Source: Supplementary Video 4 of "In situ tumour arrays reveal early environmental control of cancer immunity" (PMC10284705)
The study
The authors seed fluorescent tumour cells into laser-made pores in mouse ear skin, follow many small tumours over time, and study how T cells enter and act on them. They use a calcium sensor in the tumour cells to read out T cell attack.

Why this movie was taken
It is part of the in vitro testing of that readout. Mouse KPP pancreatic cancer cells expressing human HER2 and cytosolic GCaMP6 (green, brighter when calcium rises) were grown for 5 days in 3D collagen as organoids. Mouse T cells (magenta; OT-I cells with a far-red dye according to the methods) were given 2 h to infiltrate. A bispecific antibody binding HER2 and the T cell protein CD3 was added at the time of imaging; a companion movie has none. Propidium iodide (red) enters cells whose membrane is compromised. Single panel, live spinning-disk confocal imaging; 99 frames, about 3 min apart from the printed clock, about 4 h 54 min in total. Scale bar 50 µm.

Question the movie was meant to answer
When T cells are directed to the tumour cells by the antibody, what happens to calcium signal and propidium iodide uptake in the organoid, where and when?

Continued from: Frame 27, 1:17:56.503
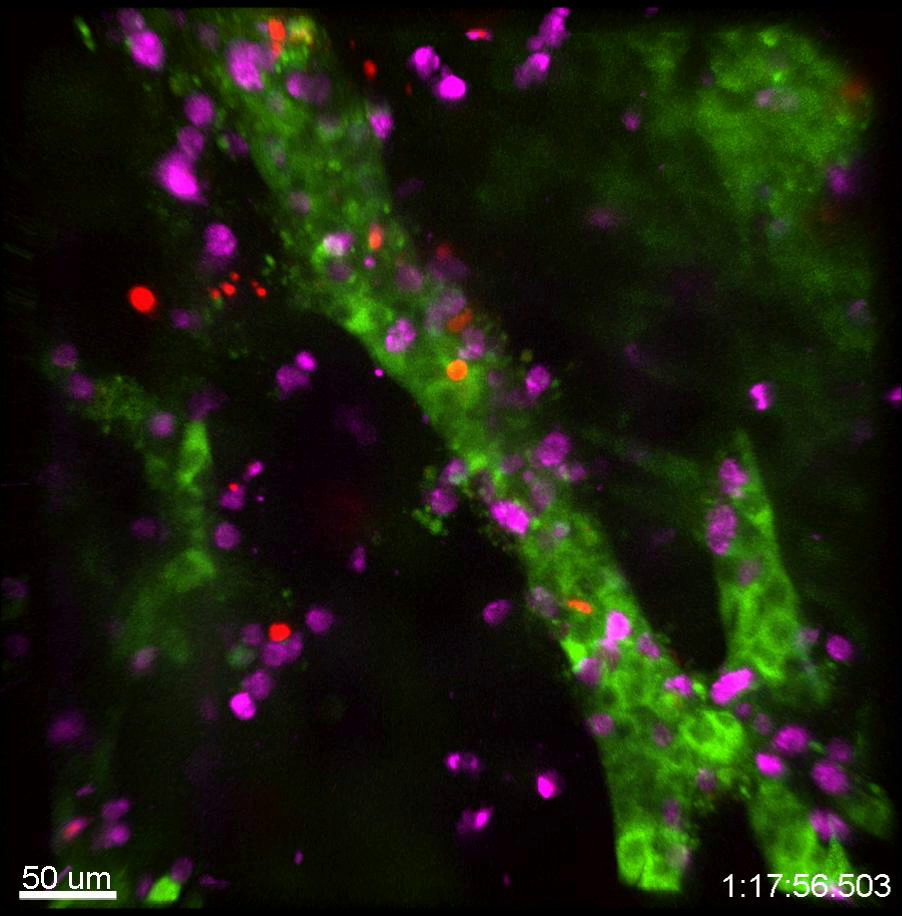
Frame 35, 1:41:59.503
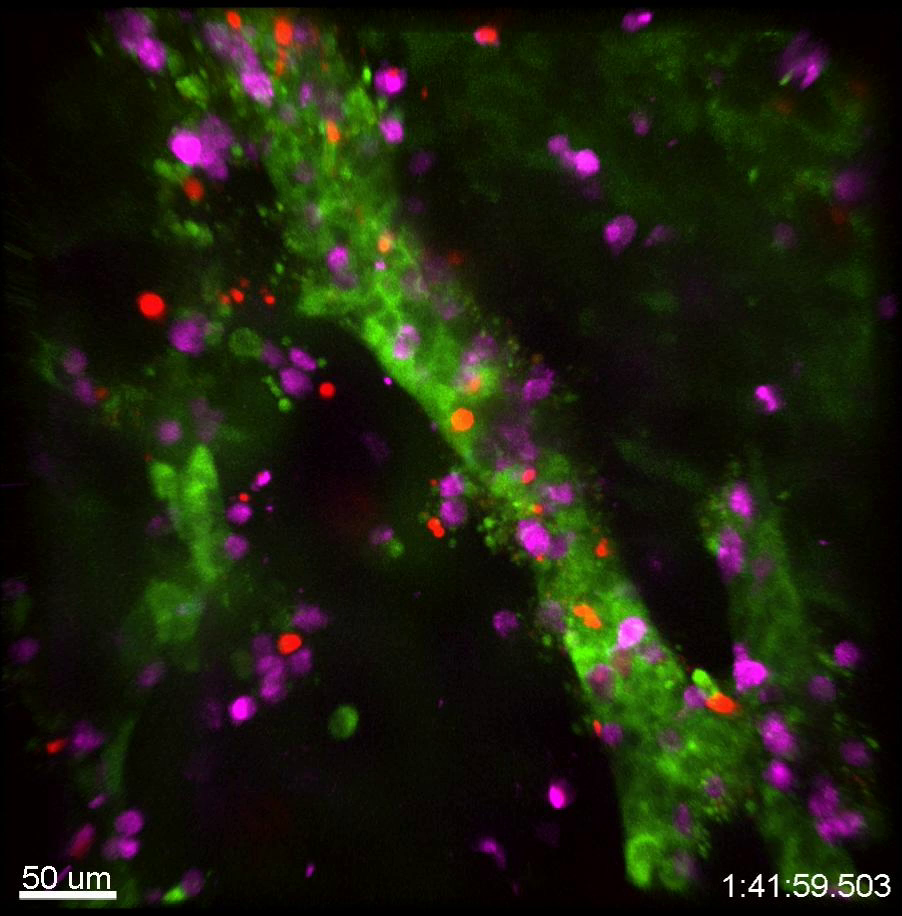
Killing by the T cells is now spreading along the organoid: propidium iodide-positive bodies have appeared in the cord above the junction, just off its edge facing the left-hand strand and at the junction, mostly near T cells. At the junction, two small neighbouring cells squeezed beside a T cell took different courses. One, rounded with weak GCaMP, held only a speck of dye from 1:27 to 1:33, then became a bright dye-filled body by 1:36. The other has had high GCaMP since 1:27 and still excludes dye. Left of the cord, a rounded GCaMP-containing body beside T cells at 1:30 was replaced by a dye-positive one at 1:33. Rounding therefore comes before full membrane failure in two cells, whereas sustained high calcium has not yet been followed by it.

Shared calcium rises remain reversible. The side-branch base and lower right branch surged at 1:30 and had largely subsided by 1:33; mid-cord cells rose at 1:42. The side-branch tip has become fragmented around its two T cells, probably through injury, without clear dye uptake.

The left-hand strand brightened and filled out again, so its earlier narrowing was at least partly low calcium rather than tissue loss.

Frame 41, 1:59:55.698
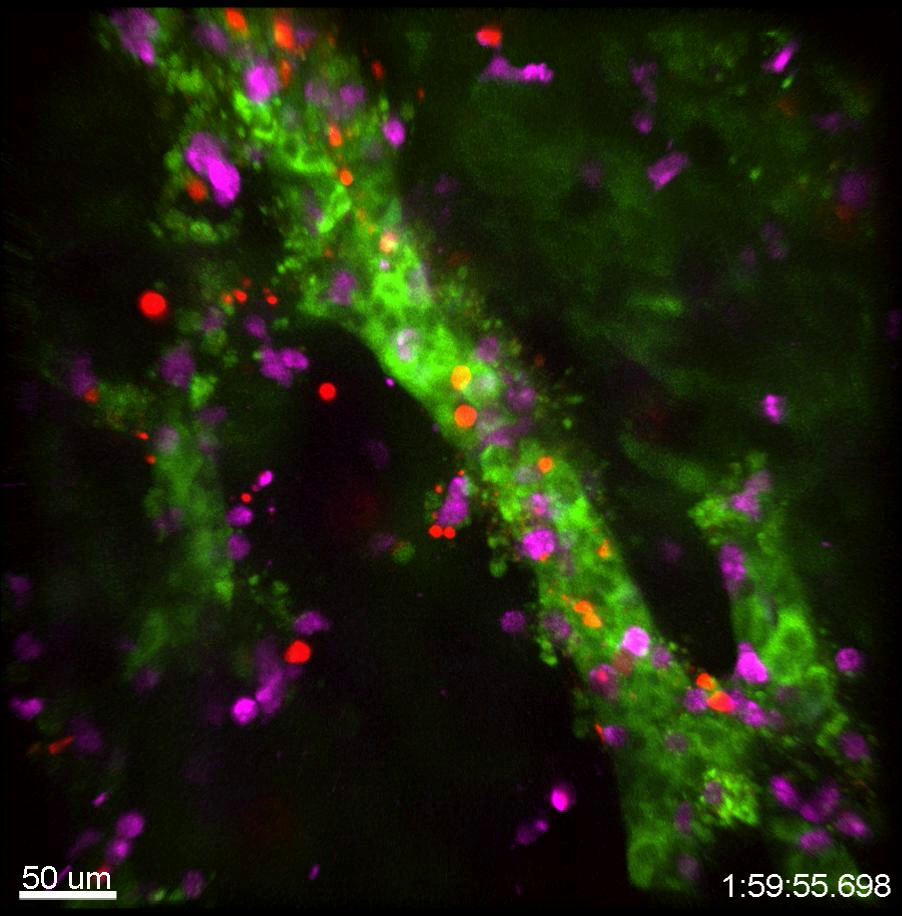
The tumour cells continue to pair reversible calcium relays with local, lasting membrane failure. The mid-cord rise faded by 1:45, and by 1:48 a hazy dye-positive spot within it had sharpened beside the compact body present since 1:03. That spot can be followed back to the double-positive cell first seen around half an hour into the movie, so it is probably the same dead nucleus returning to focus, not a new death. The junction and lower limb surged next and settled by 1:51. At 1:57 the upper cord fired intensely, and a new propidium iodide-positive body appeared at the surge's lower edge in the same frame; which came first is unresolved. By 2:00 that surge had shrunk to outlined cells and the adjoining mid-cord was high, as a relay travelling down the cord would produce, though independent firing is possible.

At the junction, the small cell that had kept high GCaMP since 1:27 lost it at 1:57 and was dye-filled by 2:00. It held its barrier through about 30 min of high calcium, then failed within about 6 min. Nearby, tumour material around a T cell has stayed bright and knobbly since about 1:45 without dye, suggesting injury and blebbing while the barrier still holds.

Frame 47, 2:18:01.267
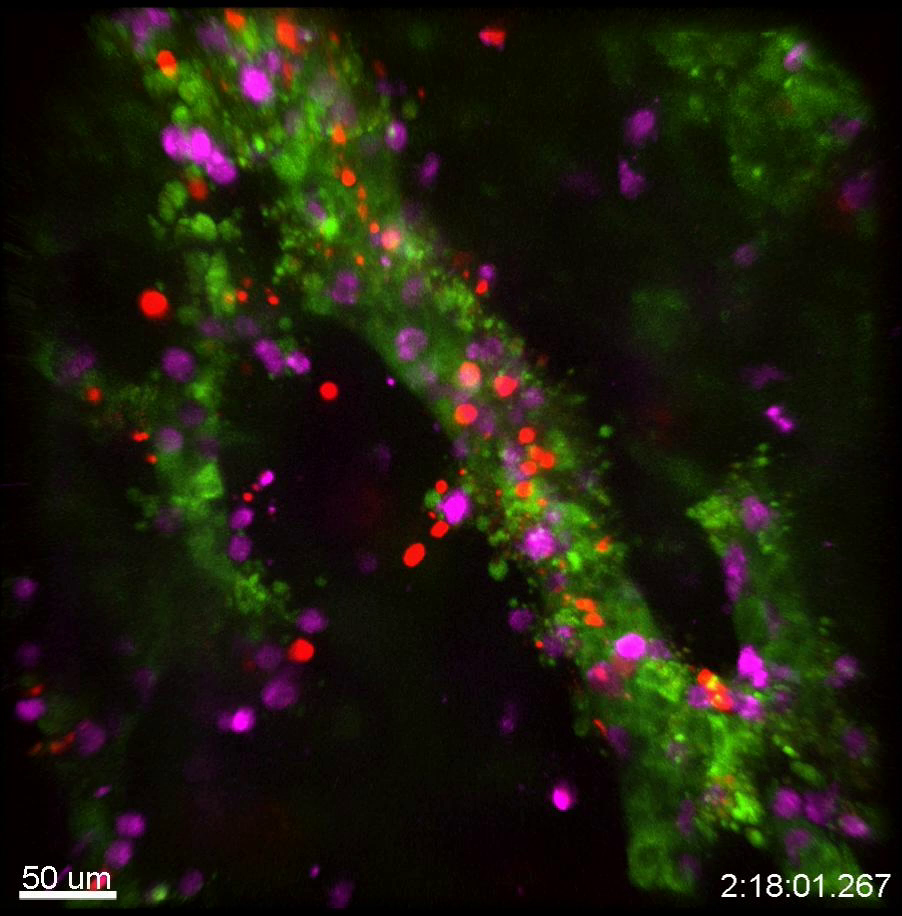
T cell killing has now concentrated in one stretch of the main cord, turning isolated deaths into a cluster. The upper and mid-cord calcium surge cleared by 2:03, and no comparably broad surge followed there. Among the T cells below the older mid-cord pair, several compact propidium iodide-positive bodies accumulated from about 2:06, and a new one beside the pair went from faint at 2:09 to bright by 2:12. GCaMP between these bodies is thin and granular, as expected if leaking, fragmenting cells lose sensor. Such loss could also break up calcium relays, though remaining cells may simply be quiet.

In the matrix beside the T cells at the cord's edge facing the left-hand strand, a rounded body with weak GCaMP showed a first streak of dye at 2:03 and was dye-filled by 2:06, repeating the rounding-then-failure sequence. Another dye-positive body appeared beside the upper T cell cluster by 2:15.

Damage is patchy: the smoother cord just above the cluster still excludes dye despite its T cells. By 2:18 the separate patch across the matrix had fired again, so tissue there can still signal.

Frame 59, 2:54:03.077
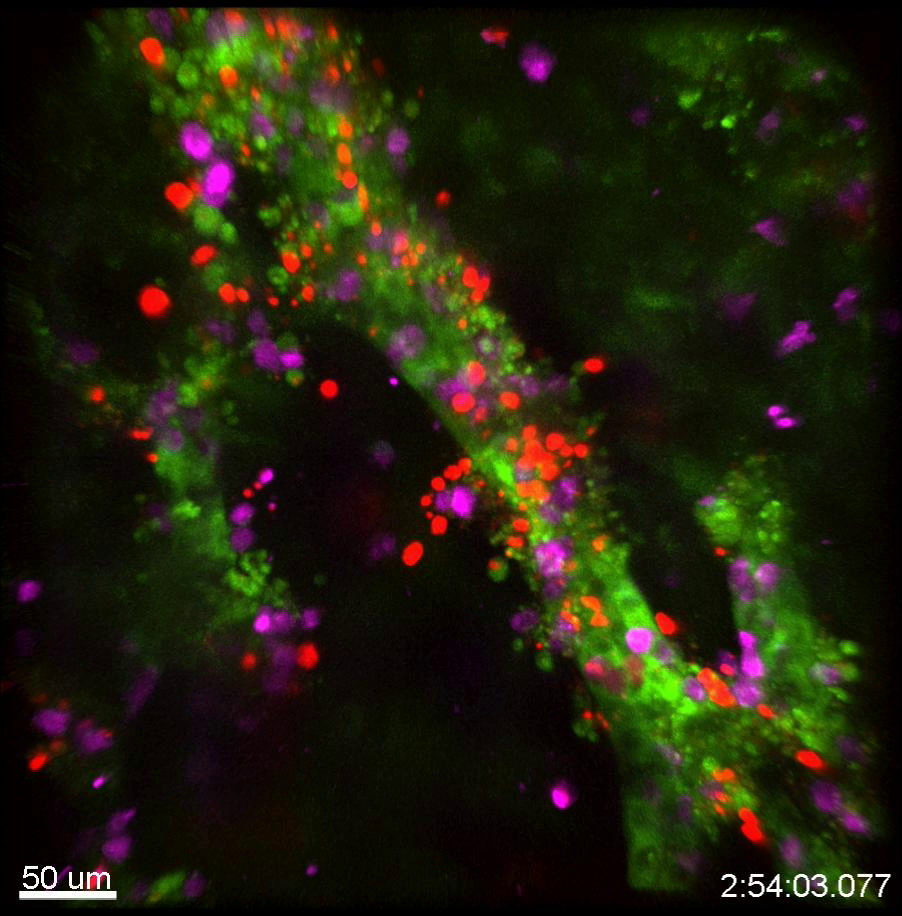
T cell killing is now spreading beyond the mid-cord cluster, and one tumour cell shows the rounding-to-rupture sequence especially clearly. On the main-cord edge facing the side branch, a rounded GCaMP-positive body appeared beside a T cell by 2:24 and still held its sensor at 2:42. By 2:48 a compact propidium iodide-positive body had replaced it. A cell probably rounded out of the epithelium, then kept its barrier for roughly 20 min before failing.

Similar dye-filled bodies have accumulated within the cluster, around the T cell on the cord's opposite edge, below the upper T cell cluster and along the lower right branch. Most persist, consistent with irreversible death.

The patch across the matrix lost its continuous GCaMP sheet by 2:36, leaving bright specks. This could be fragmentation or a fading transient, as little new dye appears.

At 2:54 cells beside the cluster and near the junction surge together, still without clear dye uptake. Survivors can therefore still signal amid the dead, though a relay across the cluster is unproven.

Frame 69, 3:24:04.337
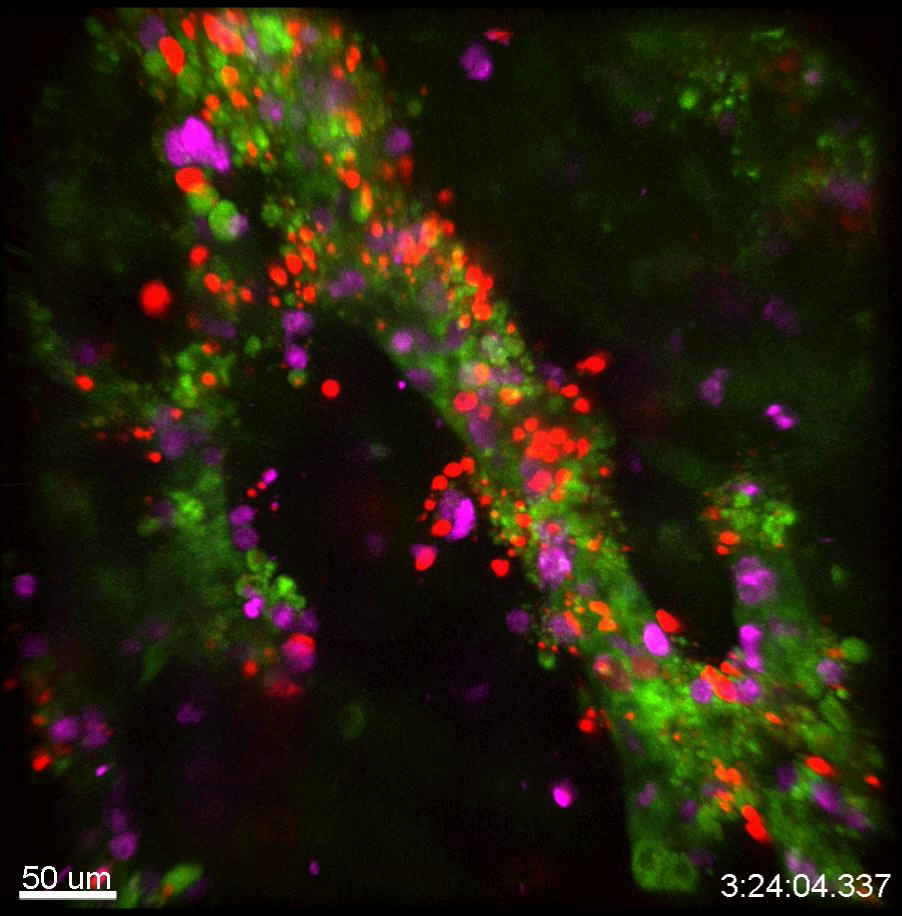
T cell killing now spreads along whole stretches of cord, while surviving tumour cells still produce brief calcium surges. Propidium iodide-positive bodies have multiplied along the outer edge of the upper and mid-cord and in its crotch with the left-hand strand, whereas the smoother inner edge largely excludes dye. Many are smaller than an intact nucleus (median about 7 µm across), so granzyme-driven death has probably condensed or fragmented the nuclei before or as membranes failed.

The surge beside the mid-cord cluster had cleared by 3:00. The upper cord then fired at 3:03, the junction at 3:06 and a patch just below the upper cord at 3:18; each subsided within about 3 to 6 min, leaving viable cells among the dead.

Beside the T cell on the cord's opposite edge, a dye-filled body has replaced a rounded GCaMP-positive one. Left of the upper cord, a rounded cell with a T cell pressed against it brightened by 3:18 but still excludes dye. The side-branch tip now contains clear dye uptake. The patch across the matrix remains in specks, favouring fragmentation over a faded transient.

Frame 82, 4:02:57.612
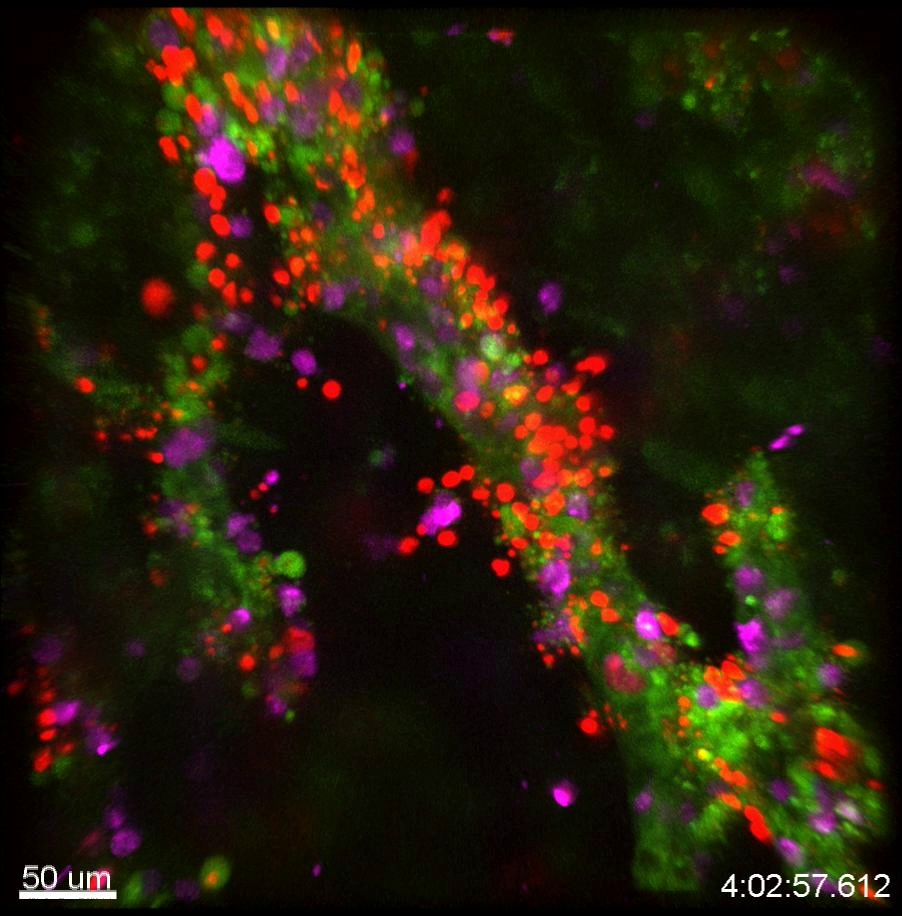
T cell killing keeps extending, while the surviving tumour cells' calcium surges now involve smaller groups. The rounded cell left of the upper cord, pressed by a T cell, kept its GCaMP through 3:57. By 4:03 a compact propidium iodide-positive body had replaced it. It therefore held its barrier for roughly 40 min after brightening, then failed within about 6 min. More dye-filled bodies line that edge, and others have appeared in the lower right branch and side-branch tip.

Junction cells fired at 3:42. Beside the T cell on the cord edge facing the side branch, just above the junction, cells fired at 3:51, then an elongated neighbour at 3:57. By 4:03 that edge had dimmed, leaving GCaMP-containing fragments next to the T cell, probably from injury, while a group of junction cells fired again. Cell death may be breaking up the relay network, though survivors still respond.

On the left-hand strand, a bright rounded cell has persisted among T cells since about 3:51 without dye, so it may be at the same pre-rupture stage.

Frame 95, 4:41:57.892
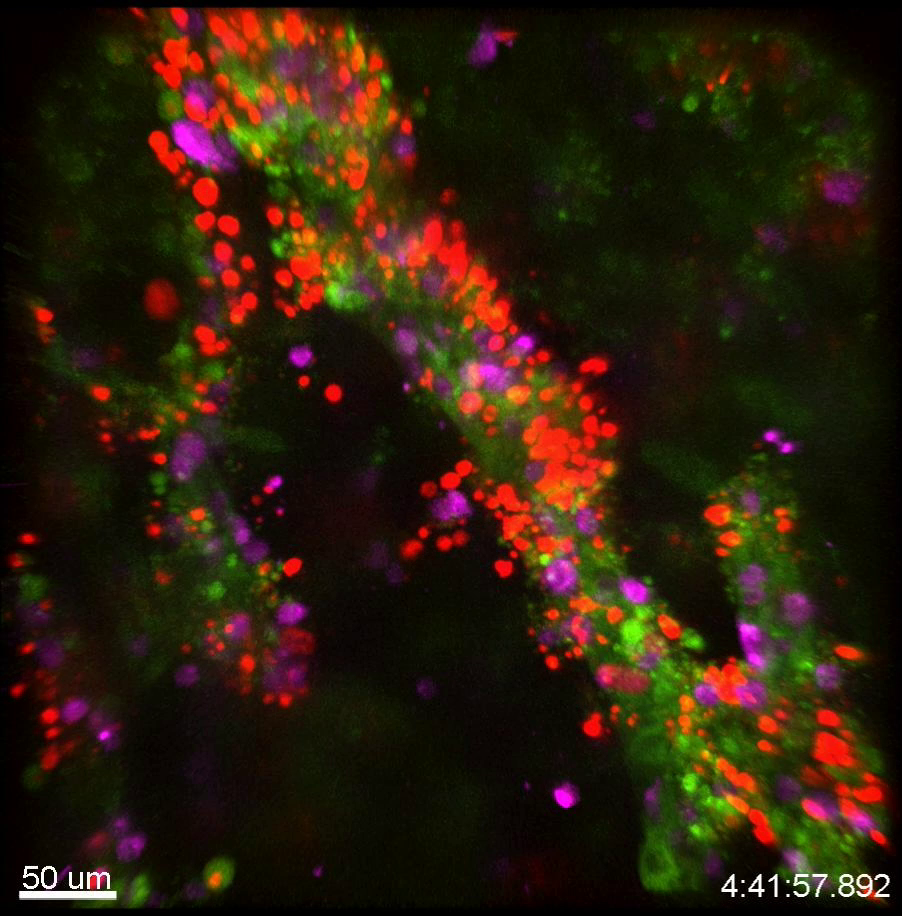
T cells are still arriving, and one more tumour cell has run from rounding to rupture. The rounded cell on the left-hand strand, suspected of being close to failing, held its GCaMP to 4:06 and lost it by 4:09 as faint propidium iodide appeared in its place; the dye brightened by 4:12 and persists. Dye-filled bodies have also replaced much of the GCaMP-containing tissue between that strand and the upper cord, and more have accumulated in the lower right branch.

On the cord's outer edge, a T cell in the matrix elongated by 4:30 and reached the tumour cells by 4:36, so attack is probably still being renewed.

Survivors still signal. Cells at and just above the junction fired brightly at 4:12, and the upper cord and side branch at 4:18; each was brief. A group in the crotch beside a T cell fired at 4:15, quietened, and fired again from 4:36, when the left-hand strand and a dim patch beyond the side branch were also briefly high. Firing at sites this far apart more likely reflects independent triggers than one relay. Just above the junction, a knobbly cell near a T cell remains bright without clear dye, probably injured.

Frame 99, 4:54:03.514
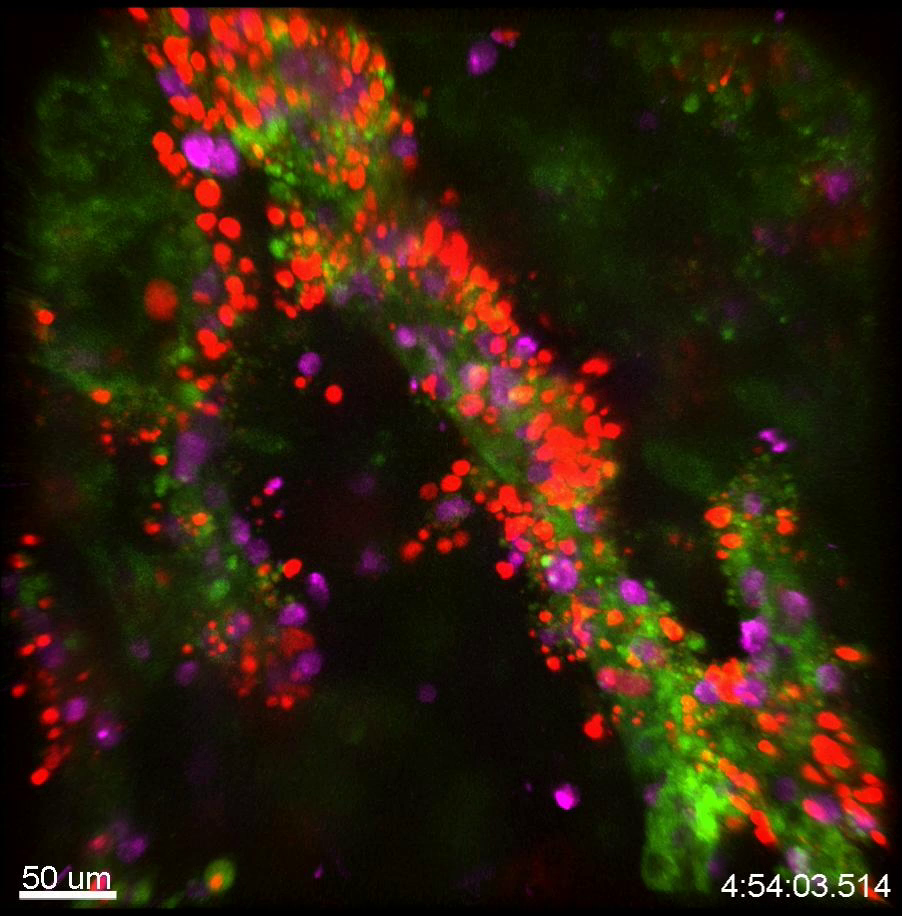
The surviving tumour cells still mount shared calcium rises almost 5 h after antibody addition, despite extensive death around them. Part of the upper cord rose at 4:45 and fell back by 4:51, while the side-branch base rose at 4:48 and dimmed within 3 min. At 4:54 the lower limb surges, mostly without clear new dye uptake, and the faint tissue left of the upper cord has brightened too. T cell hits or signals from dying neighbours could trigger these separate bouts.

The knobbly cell above the junction stayed bright through 4:48, then dimmed and broke up beside a T cell. Small dye-positive material lies there, but whether that cell ruptured is unclear. Most older propidium iodide-positive bodies persist in place.

Across the movie, calcium signalling began within minutes, was mostly reversible and became rarer after about 1.5 h, whereas dye uptake was local, lasting and cumulative, often near T cells. Over the same time without antibody, the companion culture shows only rare calcium surges, very little new dye uptake and T cells that keep moving. Frequent calcium signalling and killing therefore go with the antibody, within one field of each.

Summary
Tumour cells form epithelial cords in collagen, with T cells already on and among them. The antibody should bridge HER2 to CD3, so that T cells release perforin and granzymes without their usual antigen; the movie shows contact, not these molecules. Within 9 min, tumour cells beside T cells raised calcium, and by 15 min dozens of neighbours along about 275 µm of the main cord rose together, then recovered by 18 min. Such surges, probably relayed from cell to cell, were most frequent in the first 1.5 h; smaller ones recurred to the end.

Membrane failure came later and locally. Dye entered one mid-cord cell from 0:27, and at 0:45 a GCaMP-positive body among T cells was replaced by a propidium iodide-positive one. Deaths clustered in the mid-cord from about 2:06, then spread along the cords, the side branch and the left-hand strand. Several cells kept GCaMP for 20 to 40 min after rounding or brightening, then ruptured. At 4:54 much of the organoid was dye-positive and fragmented, yet the lower limb still surged.

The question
Calcium signal rose within minutes, in single cells beside T cells and in shared surges that mostly reversed (0:09 to 0:18, 0:36, 1:12). Propidium iodide uptake was local, lasting and cumulative, often near T cells: scattered at 1:18, clustered by 2:54 and widespread by 4:54. Where single cells could be followed (0:42 to 0:45, 1:27 to 2:00, 2:24 to 2:48, 3:18 to 4:03), rounding or lasting high GCaMP preceded dye entry and sensor loss. Calcium therefore often precedes death but does not guarantee it; in other tumour cells, perforin-dependent calcium events last a median of 30 s and about 90% are survived (PMC8410835).

The companion movie without antibody supports antibody dependence. In the first 1.6 h, calcium was high in about 0.2% of tissue there, against 8% here. By 4:54 dye-positive area had gone from 0.6% to 1.1% of the starting tissue there, against 0.6% to 27% here. T cells kept moving there and mostly stayed put here. This compares one field each, display scaling may differ, 3 min sampling hides which cell triggered each surge, and some dye-positive bodies could be dead T cells.

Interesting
1. Tumour cells share calcium rises far beyond visible T cell contacts. Two brief group surges also occurred without antibody (2:42 and 3:21 in the companion movie), so the tissue can relay calcium by itself and the antibody mainly makes surges frequent. Injured epithelial cancer cells can relay by ATP independently of gap junctions (PMC2857883), so the sensor may overcount attacked cells. I am confident the rises are shared, less so about the trigger. Faster imaging with gap-junction blockers or apyrase, and perforin-deficient T cells, would test this.

2. Some cells keep their sensor for 20 to 40 min after rounding or brightening, then lose it within about 6 min. This suggests apoptosis followed by secondary membrane rupture, a route seen in other T cell targets (PMC9043813), rather than immediate perforin lysis. I am moderately sure, from few cells. Caspase-3 reporters and caspase or granzyme B inhibition would test it.

3. The lower limb of the main cord surges strongly at 0:36 and again at 4:54, yet dye covers under 1% of it at the end, against about 27% of the upper cord. Fewer T cells, lower HER2 or better membrane repair could explain this. The difference is clear; its cause is a guess. Three-dimensional T cell counts, HER2 staining and blocking repair would separate these.

